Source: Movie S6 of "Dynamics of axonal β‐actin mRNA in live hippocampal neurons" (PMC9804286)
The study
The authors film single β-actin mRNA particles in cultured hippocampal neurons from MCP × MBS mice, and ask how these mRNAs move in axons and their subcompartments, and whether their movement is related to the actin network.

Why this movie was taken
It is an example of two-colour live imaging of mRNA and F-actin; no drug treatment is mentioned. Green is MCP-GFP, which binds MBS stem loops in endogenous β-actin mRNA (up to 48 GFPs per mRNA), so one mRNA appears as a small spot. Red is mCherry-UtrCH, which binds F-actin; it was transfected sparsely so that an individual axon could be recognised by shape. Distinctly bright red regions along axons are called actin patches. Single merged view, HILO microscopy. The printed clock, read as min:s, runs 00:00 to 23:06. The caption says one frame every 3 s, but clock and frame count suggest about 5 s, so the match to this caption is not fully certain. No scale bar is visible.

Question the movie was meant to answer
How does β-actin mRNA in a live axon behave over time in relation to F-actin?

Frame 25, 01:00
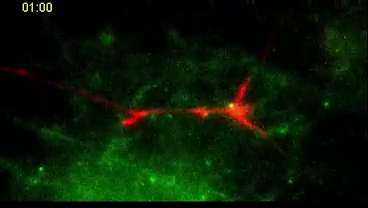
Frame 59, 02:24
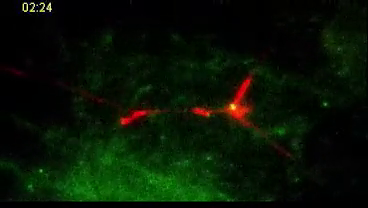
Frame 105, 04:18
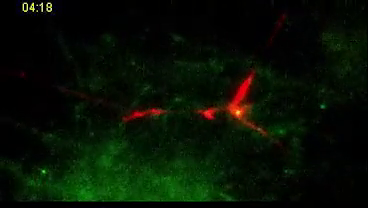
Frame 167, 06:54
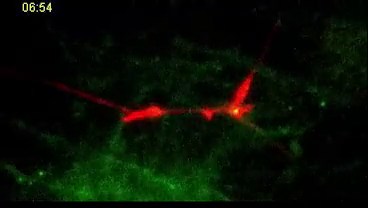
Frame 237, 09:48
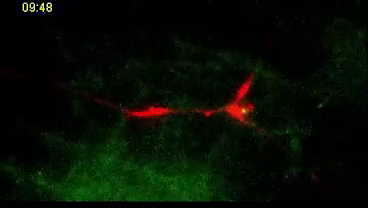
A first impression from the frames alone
Β-actin mRNA signal returns again and again to one point at the patch edge for about 17 minutes. Seen: an MCP-GFP spot sits at nearly the same corner at 01:00, 01:57, 02:24, 04:33, 06:33, 07:15, 07:51, 08:33, 17:06 and 17:48, with visits elsewhere in between. Many of these are evenly spaced contact-sheet frames, so they were not chosen for the event. Simple diffusion in a wider compartment should spread visits over the patch and would not favour one peripheral point. Inference: a lasting anchor sits there, for example a branch-base microtubule end, an organelle or a ribosome-rich site, and mRNA binds it reversibly. The site persists while F-actin in the adjacent process falls strongly, so the amount of F-actin there probably does not set the docking. Different mRNAs may use the site at different times.

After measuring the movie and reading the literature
A wandering axon mRNA revisits one patch corner
In one movie, a β-actin mRNA spot wandering inside an actin-rich axon branch point came back nine times in 11.5 minutes to one corner, but that corner took only 36 of 218 positions, was not its favourite place, and a special docking site there is not shown.

Two tests the claim needs could not be run: no channel marks a candidate anchor (microtubule, organelle, ribosome), and this is one particle in one movie. A third, the number of visits, came out against it.

The movie shows an axonal branch point filled with F-actin and a green mRNA spot wandering inside. Of 556 frames, 463 are unique images at 3 s, as captioned.

The first reader's sightings are correct: in 10 of 10 named frames the spot lies at the same corner, where the shaft meets the upper process, while elsewhere it is up to 21 pixels away. But tracking every image changes the emphasis. In the first 11.5 minutes, with 218 of 230 images usable, the corner holds 36 positions in 9 visits. The patch centre holds about twice as many. Corner positions are bursty: 23 of 36 fall at 6-9 minutes, only 2 of 82 at 9-16, with a dim return at 16-18. The late record is sparse, under a third of images.

Against simulated diffusion in several outlines and density landscapes, visit number is mostly ordinary, and corner time and the best peripheral hot spot range from unusual to unremarkable (p 0.00 to about 0.17). One simulated trap was readily seen, giving 63 positions; weaker traps were not tried. What does stand out is uneven mobility: 47 tiny steps against 13-29 expected. These are commoner at the corner (39%) than the centre (18%), circular-shift p = 0.02, but uncorrected for choosing the site, and the lower tip shows 3 of 6. Three of 14 corner small steps could be codec freezing. Injected faint spots were found equally at corner and centre, though less at other edges.

I favour confined diffusion with brief slow periods at several favoured places. A dedicated lasting anchor is possible but not shown. That F-actin does not set docking is untested: process signal falls, but F-actin at the corner hardly changes. Exchange of different mRNAs is unnecessary early and undecidable late.

In other movies, S4 resembles this, with an mRNA dwelling at a filopodium base; the S3 bouton shows no dominant point; none was tested against a null.

The paper plots this neurite in Figure 4A, with a trace oscillating in the patch and labelled diffusive, and describes trapping, but maps no site within the patch. RNA docking at branch bases for over 10 s is published, as is β-actin mRNA pausing as if anchored in growth cones. What remains new is a within-patch, single-particle description, worth a recurrence analysis on the raw channels.

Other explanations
(a) Plain confined diffusion plus patch shape or thickness and after-the-fact choice of site. For: ordinary visit number, look-elsewhere p up to 0.16, bursts. Against: small-step excess in every null. 0.25. (b) A specific lasting anchor at the corner. For: 24 s dwell, slow-step excess, reappearance of signal at 16-18 min (9 of 20 usable positions). Against: 2 of 82 positions at 9-16 min, centre preferred. A simulated trap gave 63 positions against 36 seen; only one trap strength was tried, so a weaker trap is not excluded. 0.1. (c) Easier detection at the corner. Injected spots of amplitude 60: corner 0.55, centre 0.52 early; 0.73, 0.75 late, but only 0.27-0.45 at the left and right edges, which favours the corner over other edges; at amplitude 30 almost none were found anywhere. Real early spots are about twice as bright (median 116) and usable in 95% of images; amplitude 116 was not injected. May matter late. 0.05. (d) Different mRNAs taking turns: not needed early, when one spot dominates; after 13 min undecidable, since bleaching, focus change and replacement all fit.

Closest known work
Nearest opened: PMC5563073: RNA granules dock over 10 s at bases of emerging branches in retinal axons in vivo, docking defined as stationary or oscillatory movement within a granule diameter. Same kind of place and time scale; differs in pooled RNA. PMC9804286 (opened, source): same particle, confinement and docking in patches, stationary/diffusive switching elsewhere. PMC6139529 (opened): β-actin mRNA granules become stationary 'as if anchored' in the growth-cone centre; fast movement stops on microtubule but not F-actin disruption. Abstracts only: PMC6333918 (RNA granules on late endosomes, candidate anchor), PMC10946522 (dendritic β-actin mRNP motion), PMC8394669 (detecting transient trapping in one trajectory). Left as new: only the two-dimensional, within-patch description of one particle's revisits and uneven mobility.

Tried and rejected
Rejected: drift in the interval; duplicate frames (removed); codec freezing as the whole cause (3 of 14 corner small steps remain suspect); detection as sole cause early. The first tracking run had a sub-pixel coding error; its coordinates and map were discarded and recomputed in a check, only its detection fractions are used. The first simulations mixed too slowly at 3 s and were repeated with higher D; those in turn overshoot displacement at long lags, so no single-D null fits at all lags. Not run: slow-step scan over all sites, weaker traps, formal null in S3-S5, tracking of S7 and S8, injection at real spot brightness.

